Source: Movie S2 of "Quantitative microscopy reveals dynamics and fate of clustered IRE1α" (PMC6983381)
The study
IRE1 is a stress sensor in the endoplasmic reticulum (ER) membrane that gathers into bright clusters when the ER is stressed. The authors use quantitative live and fixed microscopy in human and mouse cells to study how these clusters are built and how they behave.

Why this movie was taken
It is an example of the photobleaching (FRAP) experiments on single clusters. Human U-2 OS cells lacking their own IRE1α express IRE1 tagged with mNeonGreen (IRE1-mNG, shown in grey/white) and have been put under ER stress. A focused 405-nm laser bleaches a chosen cluster (a pulse of about 5 s) early in the movie. The magenta circle is the currently detected position of the tracked cluster; the line is the path of its centre, coloured by time. These are overlays, not fluorescence. Single panel, spinning-disk confocal, 37 °C, 1 frame per second; the printed clock runs from -00:30 to 03:39 (mm:ss). Scale bar 2 µm.

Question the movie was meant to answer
What happens to the fluorescence and position of a cluster after it is bleached, and to what extent does IRE1 exchange between the cluster and its surroundings?

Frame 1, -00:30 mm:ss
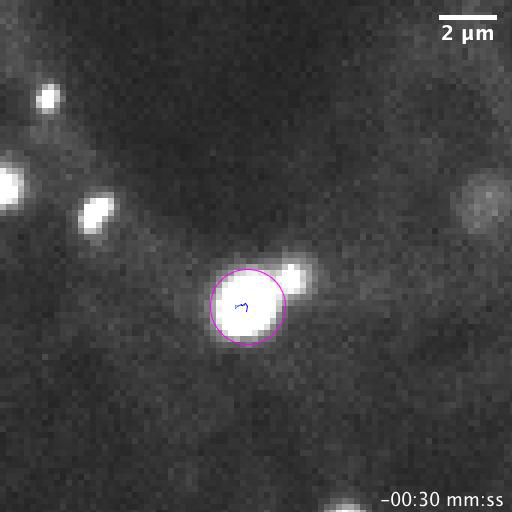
IRE1 spans the ER membrane. Its lumenal domain senses misfolded protein, and its cytosolic kinase/RNase domain, once IRE1 molecules pair up and oligomerise, splices XBP1 mRNA to raise the ER's folding capacity. Under stress some IRE1 also gathers into large clusters. This cell is already in that state: IRE1-mNG is concentrated in several discrete bright foci of very different sizes, while a faint haze between them probably includes unclustered IRE1 spread through the ER, along with cell background. The darker area above the tracked cluster may be the nucleus, though nothing here marks it.

The tracked cluster is the largest fully in view, about 2 µm across as displayed, and a smaller one touches or lies just beside it. Its signal is saturated, so its true size and internal structure cannot be judged. Whether the pair is fusing, separating or merely adjacent cannot be told from one frame.

Bleaching will destroy fluorescence in the chosen cluster without necessarily removing its protein. If its IRE1 exchanges freely with the ER pool, unbleached molecules should replace the dark ones within the movie; if molecules are held tightly, or the supply outside is small, it should stay dim. The other clusters serve as unbleached references.

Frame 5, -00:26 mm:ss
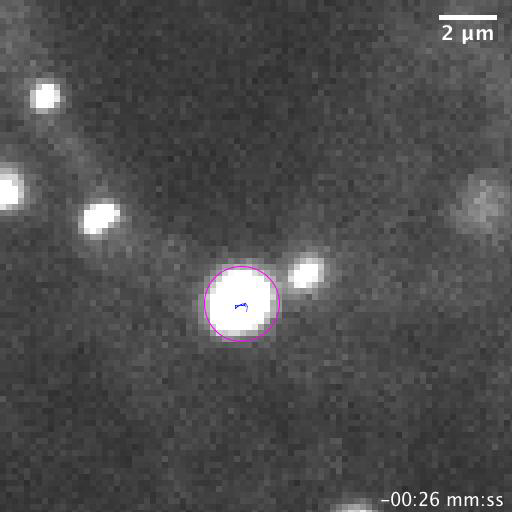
The smaller cluster separates from the tracked one. Their centres move from about 1.8 to 2.4 µm apart, mostly within the first three seconds, leaving a dim gap. They were therefore not fusing. Two independent clusters drifting apart would look the same as fission, and no bridge is resolved, though a thin ER connection could be missed.

Both partners move, the tracked cluster by only about 0.2 µm. The elongated cluster farther along the dark region's edge also shifts and reorients, in a different direction, so stage drift alone cannot explain the motion. The clusters are probably carried by the ER membrane as it is remodelled and pulled along the cytoskeleton, neither of which is labelled.

The tracked cluster keeps its saturated signal, so there is no visible bleaching yet. In the last frame the background rises everywhere, even in the dark region, which suggests stray light, possibly from the 405-nm laser, rather than IRE1 leaving clusters.

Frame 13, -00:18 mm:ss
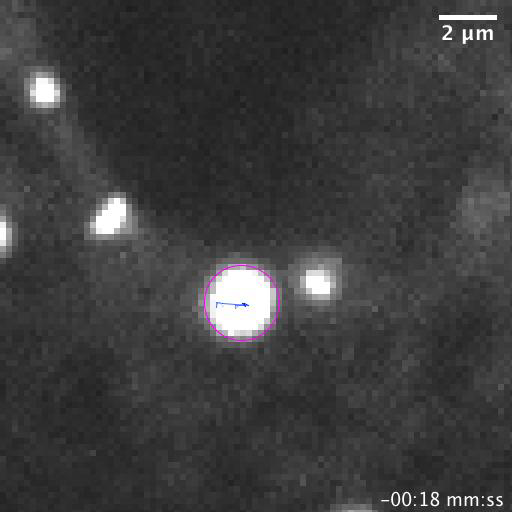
IRE1 clusters are being moved individually, and the motion is jostling rather than steady travel. The smaller partner moves out to about 3.0 µm from the tracked cluster by -00:22 to -00:21, then drifts back to about 2.7 µm, while the cluster at the field edge shifts about 1.5 µm, mostly between -00:22 and -00:19. The elongated cluster swings past vertical and back over a few seconds yet never rounds up. That suggests a body turning as a unit, perhaps held in a narrow ER element, though two unresolved small clusters could look similar.

The tracked cluster only wanders about 0.3 µm to one side and back, ending almost where it began. The drawn path reaches farther than the cluster has yet been, so its length is not evidence of a larger excursion here.

A faint band persists along the dark region's edge between two clusters, plausibly dilute IRE1 in ER membrane.

The tracked cluster is still saturated, with no visible bleaching. The background rise I attributed to possible 405-nm light comes and goes, so illumination or camera fluctuation is likelier.

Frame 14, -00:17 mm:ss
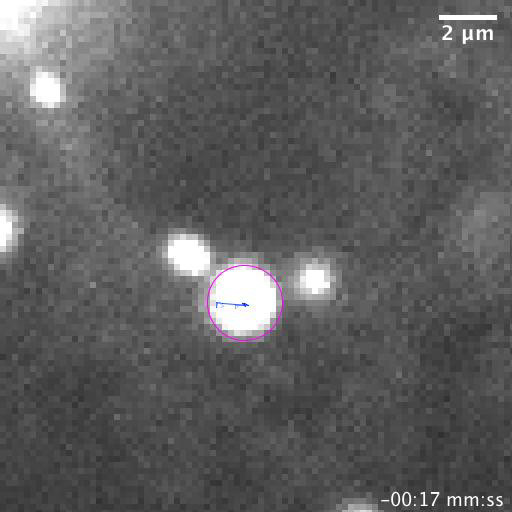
The elongated IRE1 cluster makes a fast, directed jump of about 3 µm in one second, if it is the same body, as its similar size and shape suggest. It stops almost against the tracked cluster, with centres about 2.5 µm apart instead of 5.4. The tracked cluster and its partner each shift by only 0.1 to 0.2 µm, so this is not a field jolt.

The cluster moved along the dark region's edge, where faint signal already extended toward the tracked cluster, and its long axis now points along its travel. That fits a cluster pulled along or with a narrow ER element. The speed is high for steady motor transport, so a short motor-driven burst or the recoil of a stretched tubule is plausible. The two clusters touch or nearly touch, but fusion is not shown.

The tracked cluster remains saturated. The background rises again, with an intense glow at one corner; 405-nm light or a bright body entering there could explain it.

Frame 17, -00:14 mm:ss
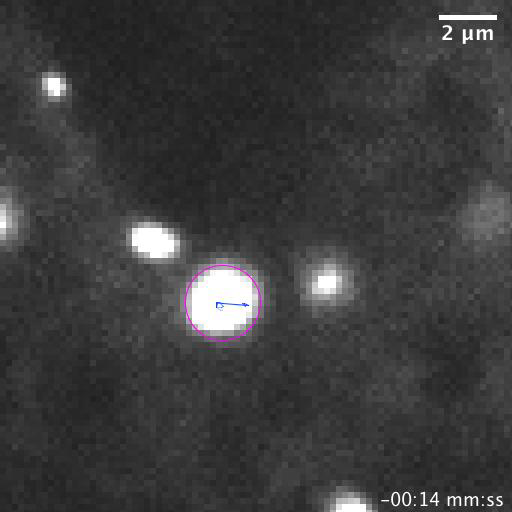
The IRE1 clusters come close without fusing. The elongated cluster backs away from the tracked one within a second, opening a gap. Their centres go from 2.5 to about 3.7 µm apart by -00:15, so brief contact or near contact was not enough to merge them, or they never shared the same membrane plane.

In the last second the tracked cluster itself jumps about 0.9 µm toward the retreating neighbour, ending about 3.2 µm from it, while its small partner, now 3.6 µm away, barely moves. This is therefore not a field jolt. It is the first large step this cluster has taken, after many seconds of jostling within a few tenths of a micrometre. A sudden tug on the ER membrane that carries it would fit; tension transmitted from the neighbour is possible but unproven.

The tracked cluster remains saturated, with no visible bleaching. The background and corner glow drop together while smaller clusters' bright cores shrink, which points to changing illumination or stray light rather than IRE1 leaving the clusters.

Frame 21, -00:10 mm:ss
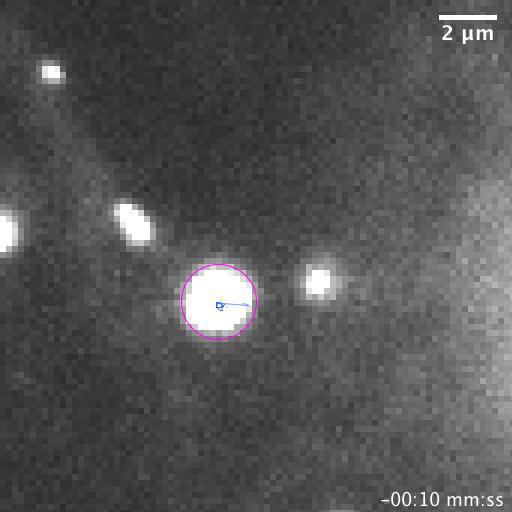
The elongated IRE1 cluster now glides steadily and turns, where earlier it jumped. It moves about 0.9 µm in four seconds, roughly a tenth of its earlier speed, widening its centre-to-centre distance from the tracked cluster from about 3.2 to 3.9 µm. Meanwhile its long axis swings into line with the faint band along the dark region's edge. This strengthens the idea that it sits in or on a narrow ER element and turns with it, though neither the membrane nor the cytoskeleton is labelled.

The tracked cluster does not return after its 0.9 µm step. It stays within about 0.25 µm of where it landed, and its small partner also moves little, so it settles at a new site, as if loosely tethered there. Another cluster slips out of the field, so neighbours still move independently.

The tracked cluster remains saturated, with no visible bleaching. The renewed one-sided glow is too sudden and diffuse to be IRE1 released from clusters; stray light is likelier.

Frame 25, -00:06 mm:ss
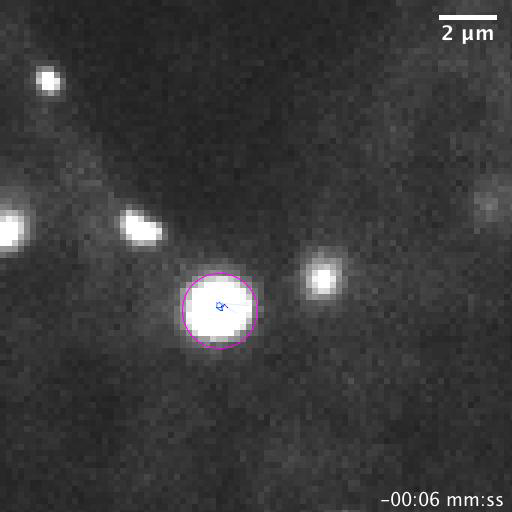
The IRE1 clusters stay local and separate, jostling rather than travelling. The tracked cluster wanders about 0.3 µm around its new site, which supports loose tethering there, while its small partner shifts about 0.2 µm the other way.

The elongated body turns back and forth from second to second while its distance from the tracked cluster stays near 3.9 µm. It ends with its long axis about 30 degrees off the faint band along the dark region's edge, so the alignment I took as support for a narrow ER element was short-lived and is weak evidence. Its outline now looks two-lobed, making a pair of small, closely associated clusters more plausible, though the lobes are not resolved.

The one-sided glow fades over about four seconds, exposing a faint, blurred spot that could be a dim or out-of-focus IRE1 cluster. Background also falls in the dark region, so this is not good evidence that ER IRE1 is being depleted. The tracked cluster remains saturated, with no visible bleaching.

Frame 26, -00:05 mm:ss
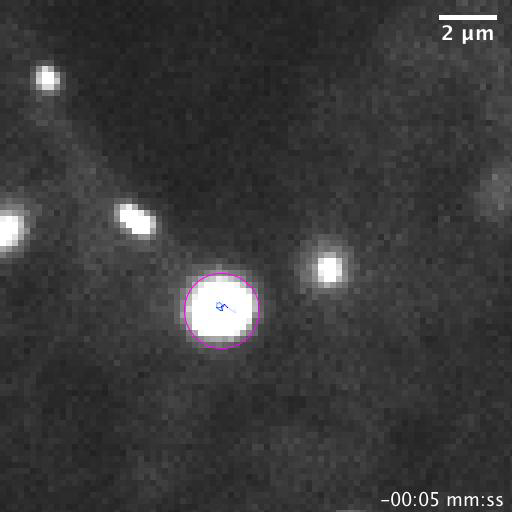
The IRE1 clusters keep moving independently, and this second brings small local shifts rather than a jump. The small partner and the elongated body each move about 0.3 to 0.4 µm away from the tracked cluster, in different directions, so their centre-to-centre distances grow from about 3.7 to 4.0 µm and from 3.9 to 4.3 µm. The tracked cluster moves less than 0.1 µm. This again fits separate clusters carried locally by ER membrane, with the largest one either tethered more firmly or simply harder to move.

The elongated body still points only roughly along the faint band, some 20 to 25 degrees off it. The band itself reads as a more continuous streak reaching back to the next cluster along the dark region's edge. A shared ER element remains plausible, but such loose alignment is weak support.

The tracked cluster is still saturated, with no visible bleaching, so IRE1 exchange remains untested.

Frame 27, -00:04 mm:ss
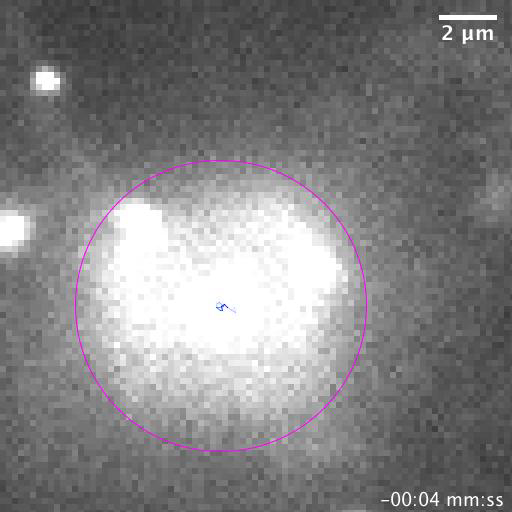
IRE1 in the tracked cluster is now probably being photobleached. A glow about 10 µm across appears within one second, centred on the cluster, which fits the start of the roughly 5-second 405-nm pulse. The cluster has not swollen or burst: a membrane protein would typically diffuse only about a micrometre in a second, and dispersal could not brighten so large an area. The glow is more likely fluorescence excited by the laser plus scattered light. It hides any loss of mNeonGreen signal, and the enlarged tracking circle follows the glow, not the cluster.

The small partner and the elongated body show as bright bulges inside the glow, so they and nearby ER IRE1 may also be partly bleached. My earlier plan to use all the other clusters as unbleached references was too broad; the two outside the glow, which remain bright and nearly in place, are safer. The earlier one-sided glows did not centre on this cluster, so they were not this pulse.

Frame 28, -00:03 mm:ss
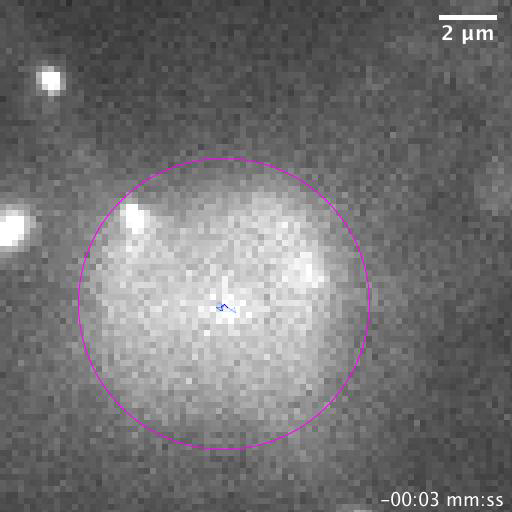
Photobleaching is now destroying mNeonGreen in the tracked cluster, while its IRE1 protein probably stays in place. Before the pulse this cluster was saturated across about 2 µm by imaging light alone. Now, even with the remaining glow added, only a patch of about 1 µm at its centre stands out, so the loss is real. Active dispersal is unlikely: within one second the small partner also fades to a weak bump, while the two clusters outside the glow keep their bright cores.

The elongated body keeps a small saturated core near the glow's rim, which suggests a weaker light dose with distance from the beam. Both neighbours are therefore compromised as references, the partner most, as I suspected.

The diffuse glow also dims, through bleaching of dilute ER IRE1 and other fluorescence or through incomplete overlap of the exposure with the pulse. Local ER IRE1 may thus also be partly dark, so early recovery could underestimate exchange. The enlarged circle still follows the glow, and the cluster shows no clear displacement.

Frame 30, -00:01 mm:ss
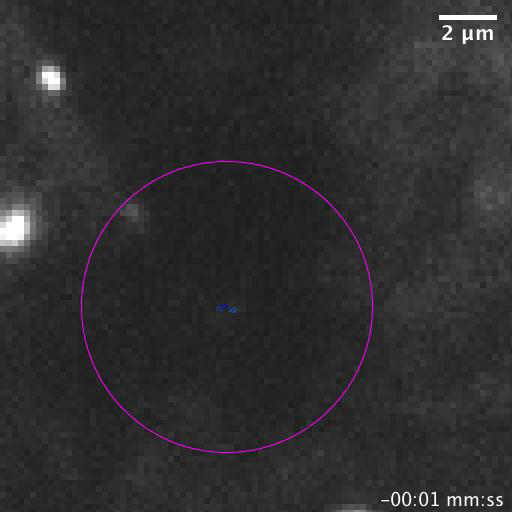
The pulse's effect is now clear: the mNeonGreen on IRE1 in the tracked cluster has been almost completely bleached. At -00:02 the cluster and its small partner could barely be told from the laser glow. The glow is gone a second later, and neither cluster can be seen. The elongated body keeps only a weak remnant, consistent with a smaller light dose near the edge. The two clusters outside stay bright and in place, so this is local bleaching, not general disassembly; the IRE1 itself is probably still there, but dark.

The haze within about 5 µm is also nearly gone, while fainter haze persists farther out, which supports bleaching of local ER IRE1 too. Unbleached molecules must therefore first travel in from more distant ER. With diffusion typical of ER membrane proteins, that would take roughly tens of seconds, so darkness now says nothing yet about exchange. The circle marks no visible cluster, so its small shift is not evidence of movement.

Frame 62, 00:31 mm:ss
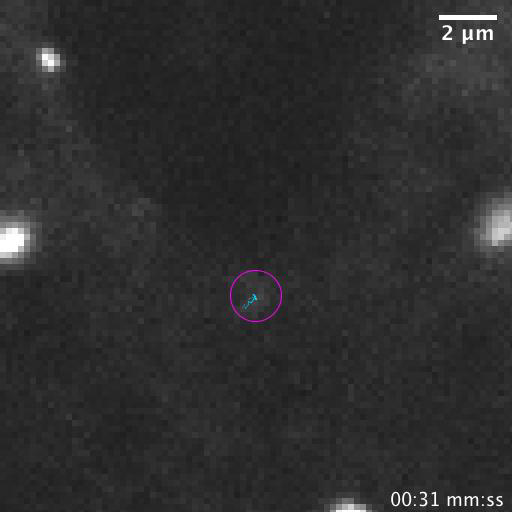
The ER around the bleached site is partly refilling with fluorescent IRE1, and the tracked cluster begins a very small recovery. Haze in the dimmed zone, at first as dark as the presumed nucleus, climbs steadily to roughly a third of its pre-bleach contrast, and that dark region's edge stands out again, while haze farther away does not rise. The gain is measured against the dark region within each frame, so the passing background rise around 00:15 to 00:20 does not explain it. Diffusion through continuous ER membrane is the likely cause; outside clusters, IRE1-mNeonGreen is reported to diffuse at about 0.24 µm²/s (PMC9217129), fast enough for this.

A faint patch lies within about 0.3 µm of the tracked cluster's last position in the first seconds, and none appears at the small partner's site, so the tracked body itself has probably survived. Its contrast with the haze roughly doubles in half a minute but is still only a few per cent of the saturated starting level. Supply is therefore arriving faster than the cluster takes it up. The elongated body's remnant gains nothing, while unbleached clusters remain bright.

The cluster appearing at the far edge probably moved into focus or view, since a blurred spot preceded it. The tracked patch and its circle drift together by about 1 µm, as a jostling cluster would.

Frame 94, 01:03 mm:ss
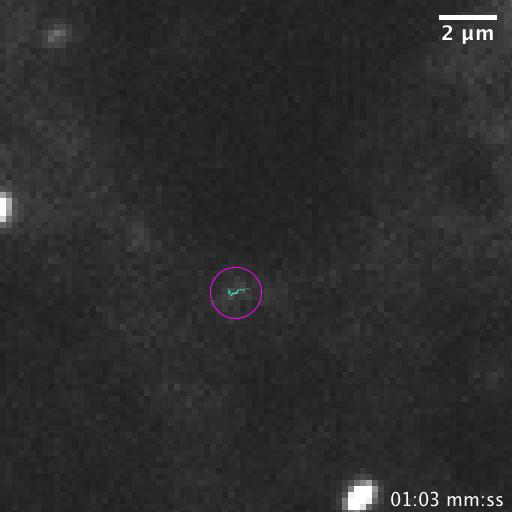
A minute after bleaching, the tracked cluster holds only a little fluorescent IRE1. Its patch brightens until about 00:40, loses roughly a third of its contrast around 00:50 to 00:58, then regains part of it, so the net gain over this half minute is small. The dip comes as the cluster changes site, so a shift in height or focus is a likelier cause than IRE1 leaving. Haze around it stops rising after about 00:50. If that haze is dilute ER IRE1, supply is now roughly steady, so most IRE1 in the cluster probably exchanges slowly. A small dilute pool would also limit refilling, and saturation before the pulse prevents a recovery percentage.

The patch stays inside the circle as both move, so it is a body and not noise. It remains at one site until about 00:46, shifts about 0.9 µm within seven seconds, and stays there. This fits loose ER tethering with an occasional change of site. The elongated body's weak remnant drifts about 0.9 µm without recovering.

The distant cluster beyond the dark region dims and blurs from about 00:52, and another vanishes between 00:47 and 00:52. Movement out of focus or view is likelier than disassembly, since two other unbleached clusters remain bright.

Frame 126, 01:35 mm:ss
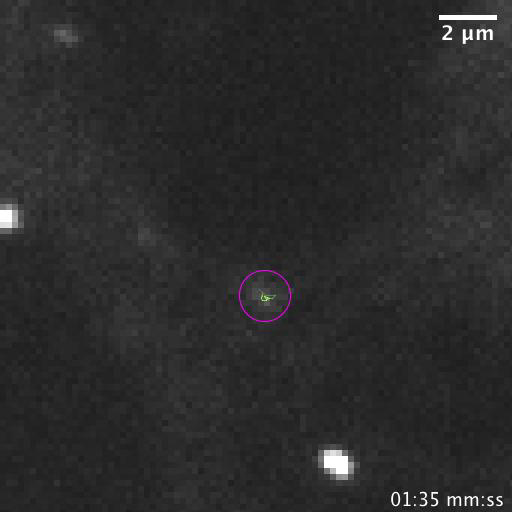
The bleached cluster slowly takes up fluorescent IRE1. Its contrast with the local haze rises steadily, by about half between 01:03 and 01:35, well beyond its frame-to-frame scatter. The haze does not rise with it and the elongated body's remnant shows no recovery, so a general brightening of the field is excluded. Even so, about 95 seconds after the pulse the patch has only about a tenth of the displayed, saturated starting contrast, so exchange is slow. A gradual change in this cluster's focus could also contribute.

The patch creeps about 0.7 µm until 01:19, edges back, then moves about 0.9 µm between 01:24 and 01:30. It ends about 1 µm from where it began, so any ER tether allows the site itself to shift. The nearest saturated cluster meanwhile moves about 1.4 µm with an opposite sideways component, so field drift alone cannot explain this.

The dim distant cluster sharpens from about 01:08 and blurs again by 01:35, which favours focus changes over disassembly.

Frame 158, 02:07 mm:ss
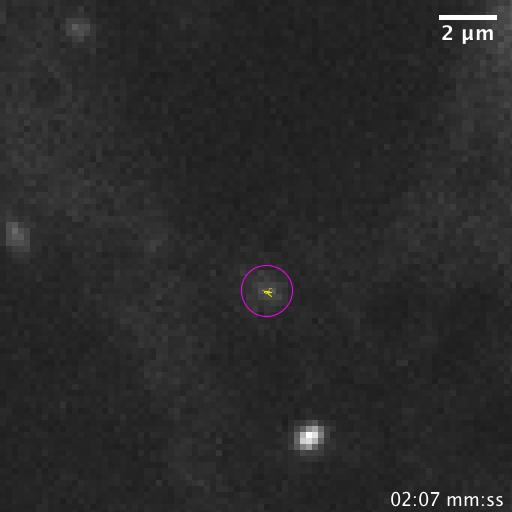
The bleached cluster's slow recovery levels off at a low plateau. Its contrast edges up until about 01:42 and then holds to 02:07, still only about a tenth of the displayed, saturated starting level two minutes after the pulse. Net uptake of fluorescent IRE1 is therefore real but limited so far. The surrounding haze thins over the same period, perhaps through imaging bleaching, so a continuing slow influx could be hidden. The cluster itself persists, staying within a few tenths of a micrometre of one site, like a loosely tethered body.

Meanwhile the nearest unbleached cluster turns and shifts about 1.6 µm between 01:40 and 01:46, then stays almost put. Such a local step fits ER membrane being pulled or rearranged rather than drift of the field.

Both reference clusters also dim. The one at the field edge drops sharply between 01:51 and 01:56, while the nearest shrinks and loses most of its saturation by 02:07. Movement out of focus probably explains the abrupt drop; gradual bleaching by imaging light, previously hidden by saturation, or loss of IRE1 could also contribute. Either imaging effect could mask further recovery in the tracked cluster, so these neighbours no longer argue against disassembly elsewhere.

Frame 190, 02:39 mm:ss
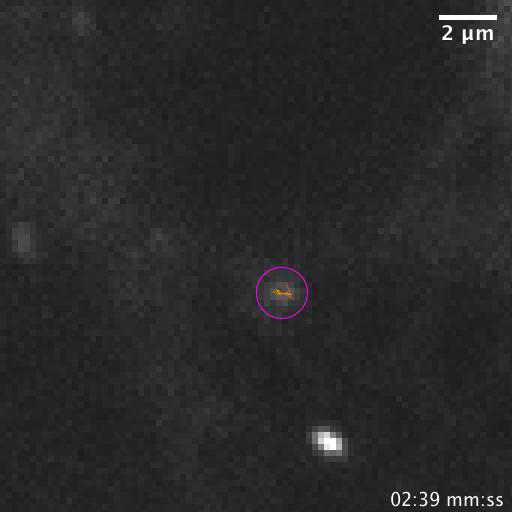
The bleached cluster stays at its low, partly recovered plateau about 160 seconds after the pulse. Its patch fluctuates by a fifth or so around that level with no sustained rise, so it gains little further IRE1 from outside. The elongated body's trace stays faint.

The nearest unbleached cluster regains a saturated core by 02:39 after dipping around 02:18. Its dimming at 02:07 was therefore mostly reversible, which favours changing focus or orientation over the bleaching or loss of IRE1 I also considered. The field-edge cluster fluctuates and ends dimmer, and a more distant one fades, probably for similar focus reasons.

The nearest cluster also swings its long axis and moves about 0.5 µm, mainly between 02:28 and 02:34. The tracked patch shifts about 0.4 µm the same way by 02:39, while the field-edge cluster barely moves. This is not whole-field drift; a shared pull on nearby ER is possible, though two independent movements could coincide.

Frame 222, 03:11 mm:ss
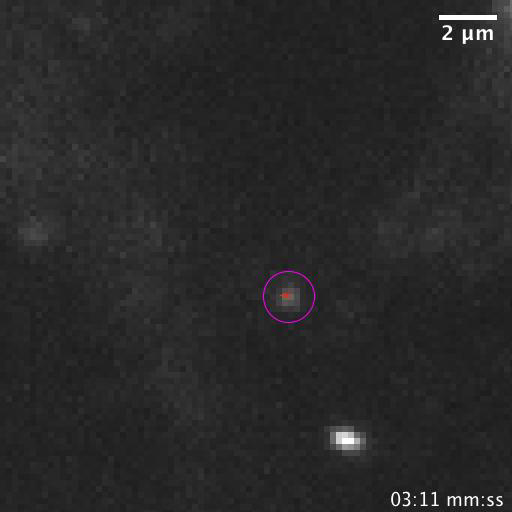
The bleached cluster shows no lasting gain in IRE1 over this half minute. More than three minutes after the pulse its patch keeps the same modest contrast, far below the original saturation. It looks slightly more compact and distinct at 03:06 and 03:11, but the nearest unbleached cluster also brightens then after dimming around 02:55 to 03:00. A focus change explains both better than new IRE1 entering, though a very small gain cannot be excluded.

The cluster dwells at one site apart from one excursion. Between about 02:54 and 02:59 it moves out by roughly 1 µm and back, and the fluorescent patch travels with the circle, so this is real motion and not a tracking slip. Such a quick return resembles a body tugged on an elastic tether. The site shifts only about 0.3 µm overall.

From 03:00 to 03:11 the nearest cluster moves about 0.7 µm and turns while the tracked patch stays put. The shared ER pull I suggested at 02:39 is therefore not sustained; local, independent membrane movement fits better. The field-edge cluster dims and blurs further, probably leaving focus.

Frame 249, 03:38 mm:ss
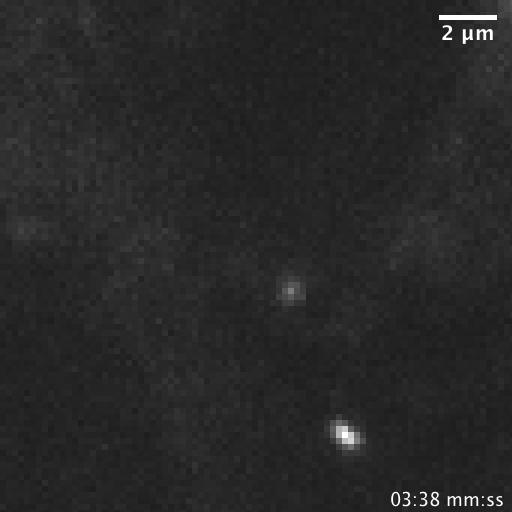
The bleached cluster survives as a discrete body and has regained a modest amount of fluorescent IRE1 more than three and a half minutes after the pulse. Its contrast with the haze is several times that of the first seconds after the pulse, yet still only about 15% of the displayed starting contrast, which was itself capped by saturation, so true recovery is probably lower. This supports slow net exchange. The patch ends more distinct than at 03:11, and this time the nearest unbleached cluster does not brighten with it, so the common focus change I favoured then cannot be the whole story. A small further influx of IRE1 is possible. A height change in this cluster alone is another explanation, because the patch broadens and elongates from about 03:24 to 03:34, then becomes compact by 03:38. The track line also hid its centre earlier. Tracking has stopped, but the cluster has not gone.

The patch stays within about 0.3 µm, fitting a loose tether. The nearest cluster turns between 03:16 and 03:20 and then largely holds that angle, again moving independently. The field-edge cluster fades further, probably out of focus. A small available ER pool, rather than tight holding alone, could still limit recovery.

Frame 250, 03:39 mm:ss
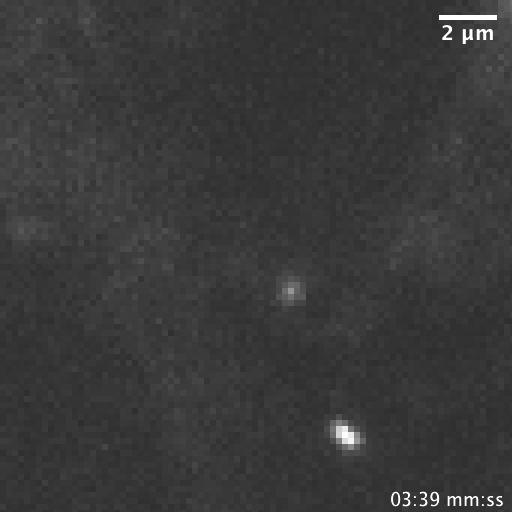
This last second carries no new biology: the picture is the previous one repeated with its display raised. The bleached cluster and its nearest unbleached neighbour keep the same positions, shapes and orientation, and even the fine grain of the haze is identical, while everything brightens together, including the presumed nucleus. It is not IRE1 entering the cluster or the ER. The slow gain seen earlier does not share this weakness, because it stood out against the haze beside the cluster within the same frames.

The movie ends with the bleached cluster intact and mobile and only partly recovered: well above the faint trace left by the pulse, but far dimmer than its saturated starting level more than three and a half minutes later. Most of its IRE1 probably exchanges slowly with the surrounding ER. A small or partly bleached ER pool could also limit recovery, so this single cluster cannot give a reliable exchange rate.

